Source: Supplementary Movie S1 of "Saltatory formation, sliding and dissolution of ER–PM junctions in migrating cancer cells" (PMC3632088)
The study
The authors use PANC-1 cells, a human pancreatic ductal adenocarcinoma line, to examine where junctions between the endoplasmic reticulum (ER) and the plasma membrane (PM) lie, and how they behave, while cells migrate.

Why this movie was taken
It is the overnight live recording of a migrating cell. Cells express YFP–STIM1 (green), an ER membrane protein that senses ER calcium. They are kept in 15 µM cyclopiazonic acid (CPA), which depletes ER calcium; STIM1 then gathers at ER–PM junctions, so bright green puncta mark the junctions. Single fluorescence panel, confocal microscopy at 37 °C and 5% CO2; the paper's figures show the section closest to the coverslip. The printed clock runs from 0 to 948 min. A scale bar is drawn without a printed length (10 µm in the matching figure; not stated for the movie). The file repeats many frames, so use the clock for timing.

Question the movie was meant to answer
Where in the cell are the STIM1 puncta, and does their distribution change over time as the cell moves?

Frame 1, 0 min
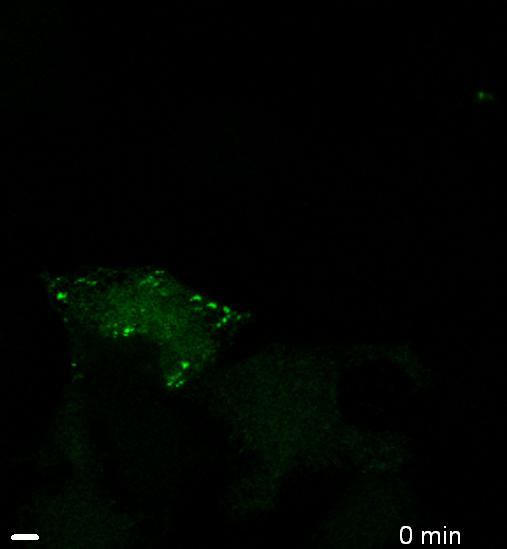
The system is a PANC-1 cell whose ER carries YFP–STIM1, a sensor of calcium in the ER lumen. Normally SERCA pumps keep the ER full and STIM1 stays spread through its membrane. CPA blocks those pumps, so calcium leaks out unreplaced. From other work, STIM1 that loses its luminal calcium oligomerises and is trapped where ER lies within tens of nanometres of the plasma membrane, where it opens Orai channels for store-operated calcium entry. With stores held empty, the puncta become a lasting map of ER–PM junctions, and the experiment asks how that map is arranged and rearranged as the cell moves.

The stores already appear depleted: STIM1 has gathered into bright puncta over a weaker, finely grained signal, probably ER STIM1 outside large clusters. The junctions lie mostly near the cell's margins. The largest line the edge facing open space and its pointed corner, while others sit at the opposite corner, along the concave border and in the short lower extension. The central body has few large ones. Dimmer neighbours show no clear puncta, probably because they express little or no YFP–STIM1. One frame cannot reveal which margin will lead, so front–rear polarity of the junctions is still open.

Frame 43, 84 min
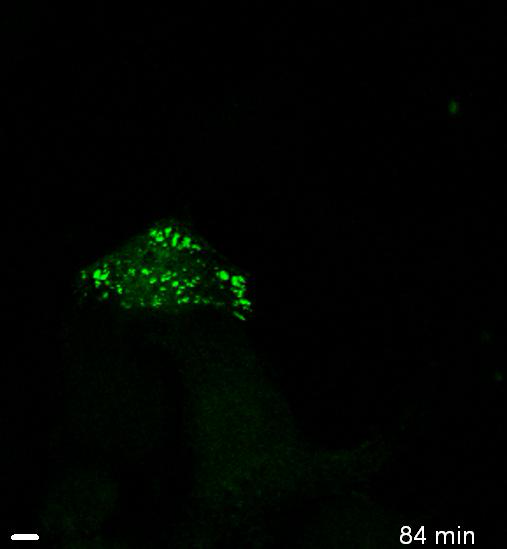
The cell has now shown its polarity: it advances into the open space and draws in its rear. The lower extensions thin within the first half hour, but their tips hold, still carrying puncta, until they let go at about 40–50 min. Meanwhile the free edge pushes out into a blunt apex, nearly two scale-bar lengths forward by 84 min. Actin-driven protrusion and myosin contraction probably power this.

The ER–PM junctions are rebuilt as the cell moves. Rear puncta vanish with the withdrawn extensions, whereas STIM1 clusters enlarge at the apex and both lateral corners, just behind a faint rim. The diffuse signal weakens relative to them, consistent with more STIM1 being captured from the bulk ER, although a small focus shift toward the coverslip would look similar. Some corner clusters become elongated, perhaps because adhesions or stress fibres shape the ER there; neither is labelled.

The front bias is not exclusive: by 84 min many smaller junctions also lie beneath the body and near the new rear margin.

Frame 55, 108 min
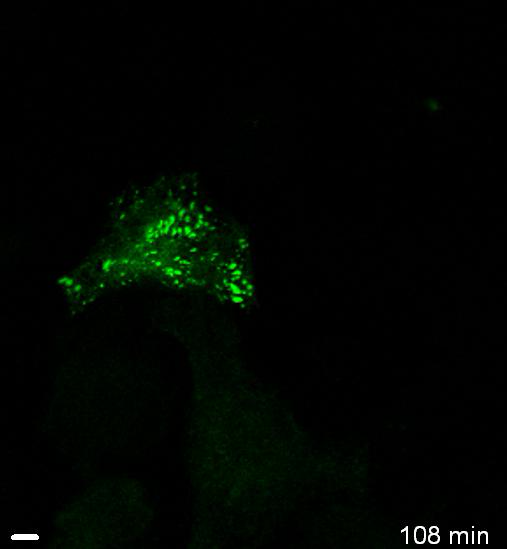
The cell pushes a new protrusion from its apex, and the ER follows to build fresh junctions inside it. A thin spike appears by about 88–92 min and then widens into a broad lamella, carrying the front well over one scale-bar length forward by 108 min. Small STIM1 puncta already dot the spike and later fill the lamella almost to its edge, so ER must be reaching new membrane within minutes, probably along microtubules or by attachment to STIM1 at growing microtubule tips, as known from other cells.

The large apical clusters advance much less than the edge. They now form a band well behind it, suggesting that established junctions are held near the substrate-attached cortex while new ones form ahead.

The rear margin moves forward and becomes concave between two persistent corners. Clusters remain at both, including the one being drawn out sideways, where some puncta are transiently elongated along a slanted axis. This fits tension between adhesive corners, though adhesions are unlabelled.

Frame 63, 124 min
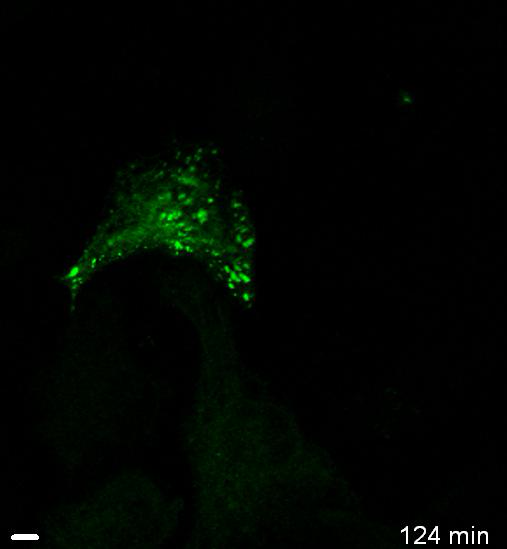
The cell is moving as a whole: its front and the middle of its rear each advance a little over one scale-bar length. The large apical clusters shift much less, so the rear margin closes on them and the one-time front band now lies in the rear half of the cell. This strengthens the idea that established junctions stay roughly fixed to the substrate while the cell passes over them.

The band also thins, while diffuse and fibrous STIM1 signal rises in the body. Junctions there may be dissolving and returning STIM1 to the bulk ER, though a focus shift away from the coverslip could contribute.

Meanwhile, small puncta follow the advancing apex, and new clusters extend forward from the right-hand corner along its flank. The opposite corner narrows into a tail with a thin trailing strand, compacting its puncta, probably under contractile pull against a remaining adhesion. Junctions along the rear lengthen into slanted streaks around 114–116 min, then shorten, consistent with transient tension.

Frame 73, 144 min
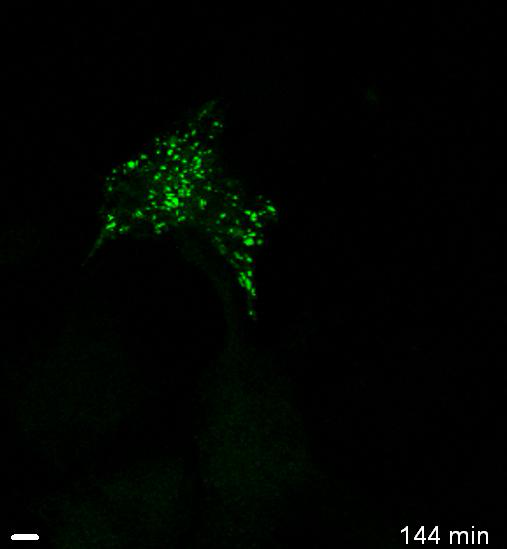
The cell sheds one rear anchor while extending its front. Its left tail lets go between 130 and 134 min, then by 138 min thins to a strand whose tip stays put as the cell body pulls away, like a retraction fibre. The strand keeps only faint STIM1, while the junctions gather at its base, so ER and junctions probably leave with the cytoplasm. The opposite tail stays anchored and lengthens slightly with its clusters intact, as a small outgrowth on that flank acquires puncta from 138 min.

The apex advances about one and a half scale-bar lengths into a point, carrying weak STIM1 and a few small junctions. Behind it, many discrete puncta now span the ventral body, so junctions are not confined to the front; the large central clusters move little.

The thinning I read as junction dissolution at 124 min was probably mostly focus, because clusters reappear sharply by 128 min in similar places as diffuse signal falls.

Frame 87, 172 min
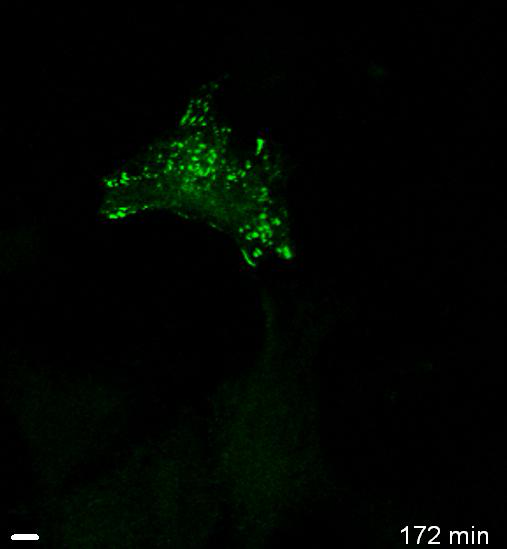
The cell spreads sideways into several anchored points, and its ER–PM junctions concentrate there while clearing from the middle of the rear. The right tail shortens steadily by nearly two scale-bar lengths, and a second corner opens beside it by 158–162 min. Junctions lengthen into streaks pointing along these corners and the left ones, suggesting that ER is shaped by tension or adhesions. From about 158 min a new outgrowth forms on the right flank, with a large cluster at its tip by 172 min, while the apex gains about one scale-bar length, then narrows.

The large central clusters stay nearly in place until about 154 min, then break up or fade as the concave rear margin reaches them; smaller puncta persist farther forward. This suggests that rear junctions disassemble rather than being carried along. By 172 min diffuse, fibrous STIM1 fills the rear arc. Focus alone is unlikely, since the corner clusters stay sharp, but the body could be lifting locally off the substrate.

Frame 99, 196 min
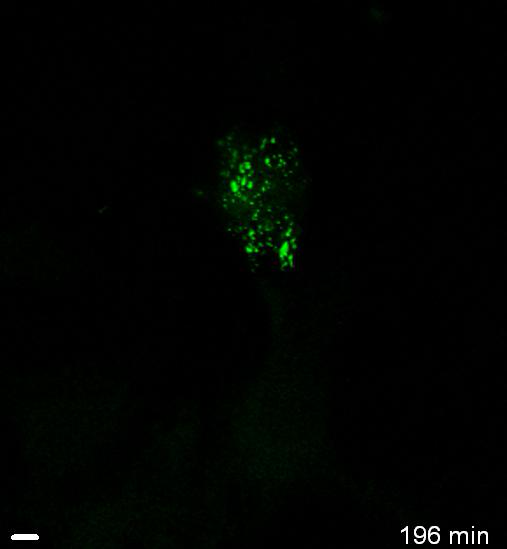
The cell abandons its old front and turns toward its right flank. The former apex collapses by nearly two scale-bar lengths, mostly by 184 min, while the right margin creeps outward by less than one and small STIM1 puncta populate it. The left corner becomes the tail: it narrows into two rows of stretched junctions, nearly merging by 192 min, and gives way before 196 min. Slow thinning followed by abrupt loss fits contractile pull against adhesions that finally release. A faint speck remains near the old tip, possibly a membrane fragment.

The body compacts into a rounder outline with puncta scattered across it, including the former rear arc. Its largest clusters lie on the newly trailing side and at the still-anchored lower right corner, so junction size does not simply mark the front. Central clusters shift rightward with the body, so my substrate-fixed idea does not hold throughout; they may be carried or rapidly rebuilt. Dimmer neighbours suggest that focus contributes to the loss of diffuse signal.

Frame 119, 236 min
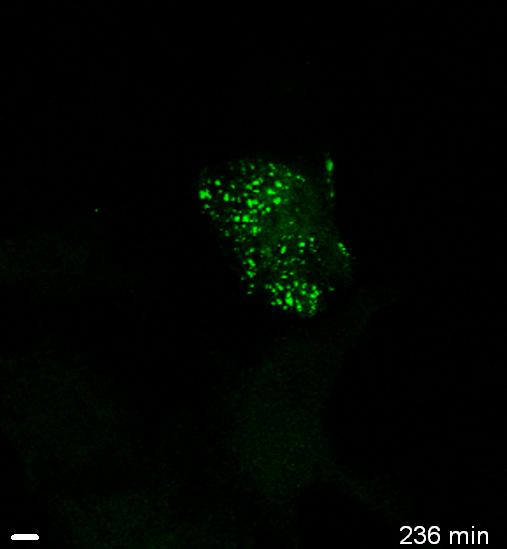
The cell respreads instead of committing to its right flank. That side and the lower end each advance by about one and a half scale-bar lengths. The lower end gains ground steadily, so the corner I called an anchor is now an advancing lobe. The former apex holds until about 222 min, then withdraws quickly to leave a thin upper-right corner lined with puncta. The right edge becomes concave between this corner and a new outgrowth lower on that side, while the left side pushes out again with a large cluster at its tip. Several protrusions probably compete, with no stable front.

STIM1 redistributes accordingly. The compact lower cluster gives way to many separate puncta as its lobe broadens, perhaps through junction splitting or fresh formation. Junctions remain dense on the left and lower end, but are sparse in the right interior, where diffuse STIM1 rises by 230 min. The ventral membrane there may lie farther from the ER or the substrate; brighter neighbours suggest focus contributes.

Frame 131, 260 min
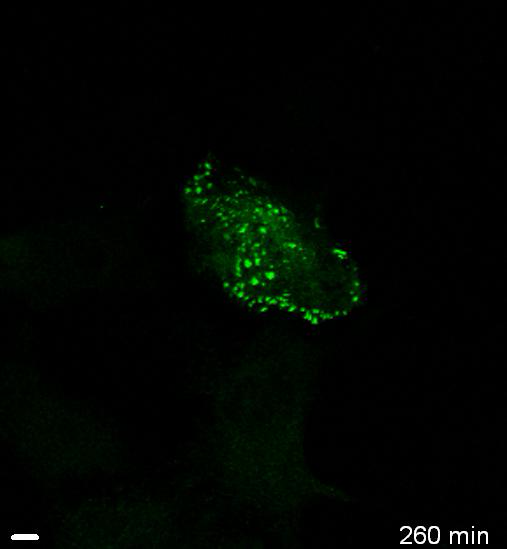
The cell resolves part of its competition between protrusions: the lower lobe and right-flank outgrowth merge into one broad lower-right lobe as the upper-right corner draws in. That corner withdraws by nearly two scale-bar lengths, its puncta fading and shrinking to one small streak. The left corner meanwhile pushes out modestly, so the body lengthens between two opposed ends and still has no single front.

The lobe's ER–PM junctions shift to its rim. STIM1 clusters that filled the lower end give way to a nearly continuous row along the margin by 256–260 min, continuing around the right edge, while the lobe's interior keeps few. Junctions probably form or persist where cortex and adhesion hold the membrane close to ER, but neither is labelled. Large clusters in the left-central body persist, so this is not wholesale junction loss.

The left cluster gives way to several smaller puncta as its corner extends. Diffuse STIM1 fills the left flank by 256–260 min with few junctions; ER may have entered before junctions formed, or that flank may sit above the focal plane.

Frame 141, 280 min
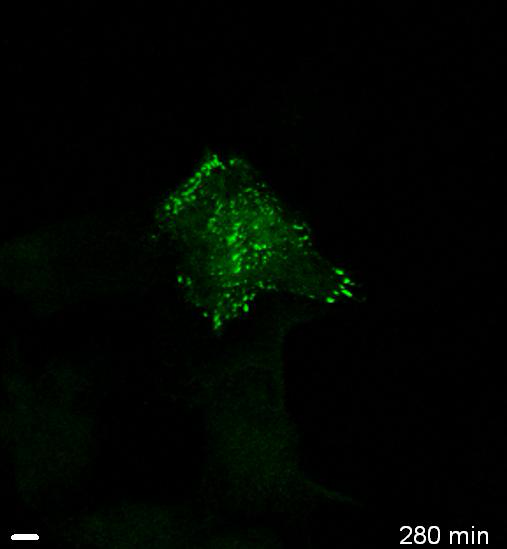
The cell settles its competition leftward: the left side spreads while the lower-right lobe becomes a tail. The left margin gains about one scale-bar length and a new lower-left corner opens. The lobe narrows gradually, its lower corner drawing in quickly after 276 min, but its tip holds almost still, which fits contraction against a remaining adhesion. The lobe I treated as advancing at 260 min has therefore become the rear.

ER–PM junctions mark both ends. STIM1 puncta form a dense row along the upper-left edge by 270–274 min, and others appear at the lower-left corner as it extends. The intervening left flank first carries diffuse STIM1 with few puncta, supporting ER entry before junction formation. At the tail tip, the rim junctions persist and regroup into a few large clusters, some elongated along the tail by 280 min, while its interior stays sparse. Large central clusters remain as a band through the body. Their blurring at 280 min, as diffuse signal rises, may partly reflect focus.

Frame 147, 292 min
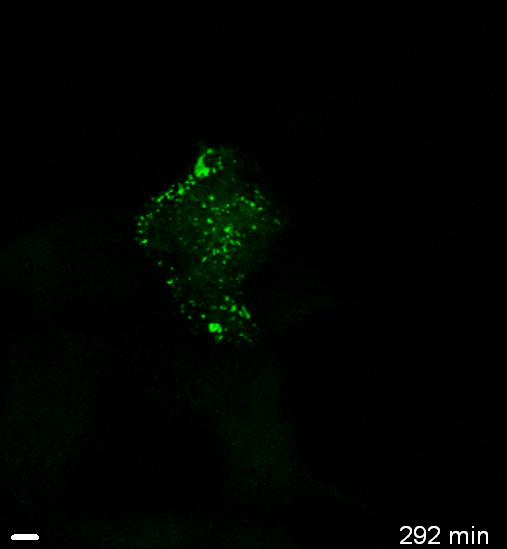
The cell completes its leftward turn by releasing the lower-right tail. The tip recoils about three scale-bar lengths in 6 min, fastest in the first 2, as expected when adhesions give way under stored contractile tension; this supports the anchored-tail reading. Its STIM1 clusters travel inward with the tip at 282–284 min, then dwindle and are lost by 288 min. These junctions are therefore first withdrawn with the cytoplasm and seem to disassemble only afterwards.

The left margin advances by somewhat over half a scale-bar length. It again fills with diffuse STIM1 first, then gains a row of rim puncta by 290–292 min, strengthening the ER-first sequence.

At the apex, puncta merge progressively into one large cluster that surrounds a dark centre by 292 min, perhaps ER wrapped around a vacuole or membrane fold. Another large cluster persists at the lower corner, which spreads slightly rightward below a new waist. Central puncta become sparser, although dimmer neighbours suggest focus contributes.

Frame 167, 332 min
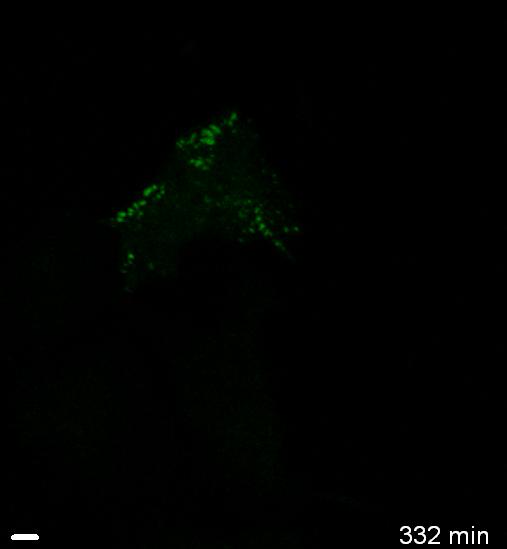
The cell makes its lower end the rear and re-forms as a crescent advancing apex-first, so the leftward turn I called complete at 292 min was only temporary. The lower end narrows into a tail whose tip creeps outward until about 318 min, then withdraws more than two scale-bar lengths by 332 min, mostly between 324 and 330 min, again resembling tension followed by adhesion release. Its STIM1 clusters stretch along the tail, then fade during withdrawal, leaving a concave rear almost free of large junctions.

Junctions now concentrate at the apex and lateral corners. The apical ring collapses within about 4 min, and its puncta later spread toward the advancing edge, making a wrapped vacuole less likely. The upper-left row coarsens into elongated clusters, while right-flank puncta gather and align toward their corner, perhaps following stress fibres. The upper-right margin expands with faint diffuse STIM1 but few puncta, so protrusion alone does not guarantee dense junctions. Central puncta largely disappear by 326 min, while corner clusters remain clear; dimmer neighbours suggest focus or bleaching contributes to the later fading.

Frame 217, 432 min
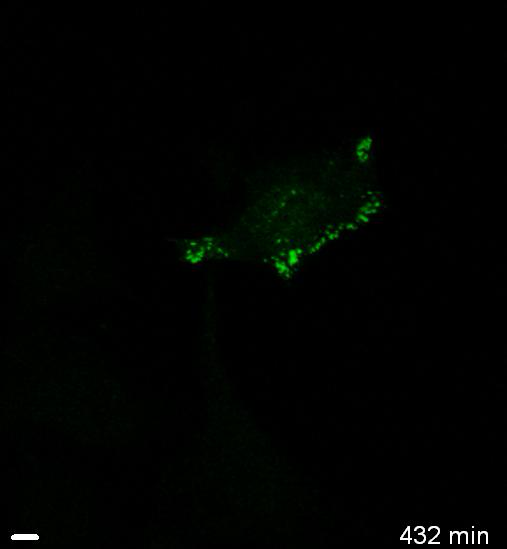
The cell abandons its upper-left front and repolarises toward its right flank, so the apex-first advance I described at 332 min was short-lived. The two left corners are lost by 376 min and the apex shrinks to a faint spike by 382 min, while the right margin advances about three scale-bar lengths overall. In the left corners junction loss comes first: STIM1 puncta fade almost completely between 352 and 364 min while the longer tip hardly moves and right-lobe puncta stay sharp. That tip snaps back only at 370–376 min. Junctions can therefore go before a tail releases, unless it had lifted off the coverslip.

ER–PM junctions follow the new front in two steps. STIM1 puncta first fill the right lobe (348–366 min), then thin beneath it as a row forms along the advancing edge and a dense cluster condenses at the lower corner by 398 min. This repeats the lower lobe's earlier shift from filled to rimmed, favouring local disassembly and reassembly, though sliding is possible.

Junctions also persist at stationary corners: the lower cluster barely moves after 398 min, and a new left corner accumulates puncta while its tip holds, probably through adhesion. The upper-left cluster narrows to a streak and disappears between 416 and 432 min as its corner retracts. Dense peripheral junctions thus mark both the new front and anchored rear corners, with only small puncta beneath the body.

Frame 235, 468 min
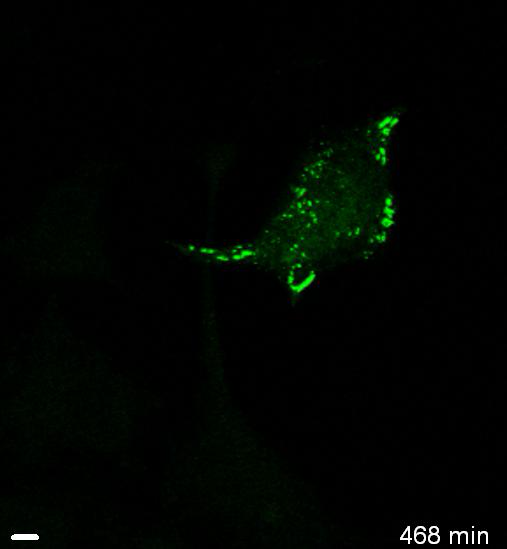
The cell keeps moving toward its right flank, stretched between an advancing side and a left corner that has become a tail. The upper-right corner extends by more than one scale-bar length, while the tail tip holds nearly still. Its STIM1 puncta spread along the narrowing tail and line up by 468 min in nearly one row, as expected if contraction against a lasting adhesion draws the ER out.

The lower-right rim row thins from about 444 min and is largely gone by 462 min, as that margin bulges outward by roughly one scale-bar length. Diffuse STIM1 fills the new area with few puncta, so junctions probably disassemble or regroup toward the flanking corners faster than new ones form. Upper-right clusters split into elongated streaks; lower-corner clusters become a hooked arc around a dark centre, perhaps around a membrane fold.

Small puncta now also line the upper-left flank, partly because the rear margin has moved up to them. Brightness fluctuates together with neighbouring cells, so their apparent strengthening may be focus.

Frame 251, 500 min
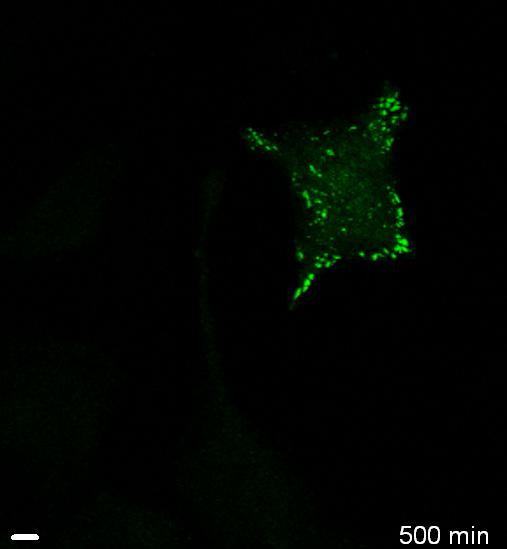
The cell lets go of its left tail and becomes a four-cornered shape, stretched between anchors with no single clear front. The tail tip creeps inward until about 478 min, then withdraws quickly and is nearly absorbed by 490 min, more than four scale-bar lengths in all, as expected when adhesions fail under tension. Its junctions are still present in the shortening tail at 484 min but gone by 490 min, again suggesting that withdrawal precedes disassembly.

Almost at once a new upper-left corner opens. It carries faint STIM1 and few puncta at 484–490 min, then gains a cluster at its tip by 494 min and rows of puncta by 500 min, supporting ER entry before junction formation.

The lower-right margin rebuilds its row of rim junctions as it sharpens into a corner, so the earlier loss there was temporary. The upper-right streaks split into many puncta as that corner broadens. The lower tip barely moves while its hooked arc opens into streaks along the narrowing tail, making a stable membrane fold less likely.

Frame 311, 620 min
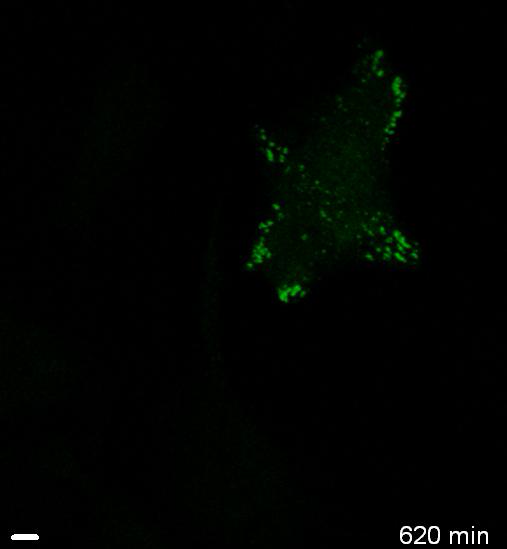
The cell stays spread between several corners and elongates instead of choosing one front. The upper-right lobe advances about one and a half scale-bar lengths, while the lower tail, nearly fixed at its tip, widens from a strand into a lobe that splits by 600 min into two corners. So this was not simply a rear awaiting release.

ER–PM junctions again follow the margins. STIM1 puncta fill the upper-right lobe at 540 min, then give way to a row along its right rim by 580 min: the filled-to-rimmed sequence seen twice before. At the nearly stationary lower-right corner, the rim row condenses by 540 min, then opens into near-parallel streaks, perhaps along stress fibres or adhesions.

The upper-left corner thins, keeps puncta mainly at its base, and is gone by 560 min; a new one with clusters stands nearby by 620 min. Junctions beneath the left body seem to vanish at 518–520 min, but the whole field, neighbours included, dims then, and they are back by 522 min. Afterwards they dwindle slowly relative to the lower-right cluster, so their loss is gradual.

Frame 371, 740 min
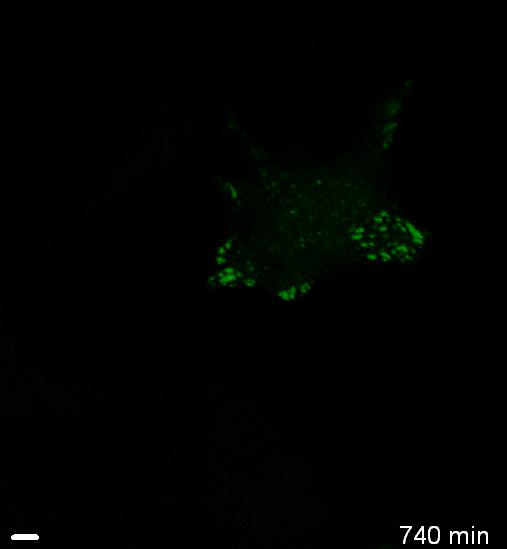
The cell turns its upper lobe into a tail and gathers its mass toward the three lower corners. The upper-right lobe narrows between 700 and 720 min with its tip nearly fixed, then draws in by nearly two scale-bar lengths by 740 min, and the margin behind it becomes concave. This again fits contraction against an adhesion that gives way. A few elongated junctions still lie in the tail. The upper-left corner thins to a faint strand, its puncta mostly lost, while a small corner with one streaked junction opens below it.

The lower-left corner advances slightly over one scale-bar length and regroups its puncta around the new tip, whereas the bottom cluster barely moves. The nearly stationary lower-right lobe gains a rim streak yet stays filled with separate, coarser junctions, so filled-to-rimmed is not a universal sequence. These lasting corners probably provide the anchorage. STIM1 dims everywhere at 660–680 min and partly recovers, which suggests focus rather than junction loss.

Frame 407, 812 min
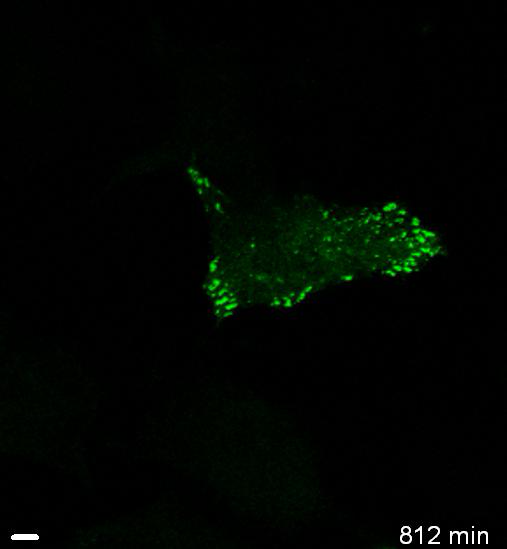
The cell finishes absorbing its upper tail and stretches between a right-hand lobe and two left corners. The tail shortens in steps, by roughly two scale-bar lengths between 752 and 764 min, then a pause, then its remainder is absorbed between 776 and 788 min. Adhesions therefore probably failed one after another. The upper margin follows downward, and the faint upper-left strand disappears.

As the tail merges with the right lobe, STIM1 puncta appear at its base and then at the lobe's new upper corner, so junctions may be inherited with the absorbed ER or built afresh. The lobe's tip advances only about half a scale-bar length, yet its largest junctions now line the rim, with smaller ones behind: a partial filled-to-rimmed shift.

The small upper-left corner extends by about one scale-bar length, mostly by 776 min, then holds with puncta along it. Lower-left junctions become near-parallel streaks as that corner moves downward, perhaps guided by stress fibres or adhesions. The late brightening includes neighbours, suggesting focus rather than new STIM1 recruitment.

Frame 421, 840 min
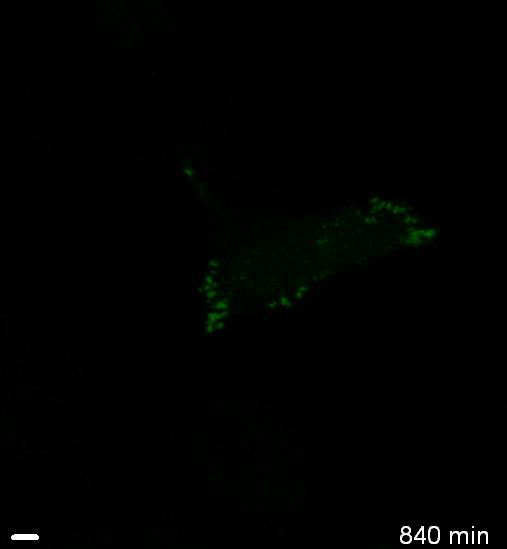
The cell narrows between its anchored corners, and its ER–PM junctions become more strictly peripheral. The right lobe's lower margin draws in gradually by nearly one scale-bar length, and its rim puncta thin out from about 822 min. The remaining junctions crowd into a dense cluster at the tip and a group at the upper corner. Contraction between adhesions probably drives this, gathering some junctions at the tip while others disassemble.

The partial filled-to-rimmed shift I noted at 812 min goes further, though not to completion: the area of the lobe's interior occupied by puncta falls by nearly half. Small STIM1 puncta inside the lobe, briefly arranged in rows near its upper flank around 826–830 min, fade by 836 min while the corner clusters remain bright, so focus alone is an unlikely cause. The overall dimming by 840 min, shared with neighbours, probably is focus.

The lower-left corner creeps outward by about half a scale-bar length with its clusters, and the small group along the bottom edge barely moves. The upper-left extension keeps its tip in place but thins and loses most puncta, resembling earlier tails before release.

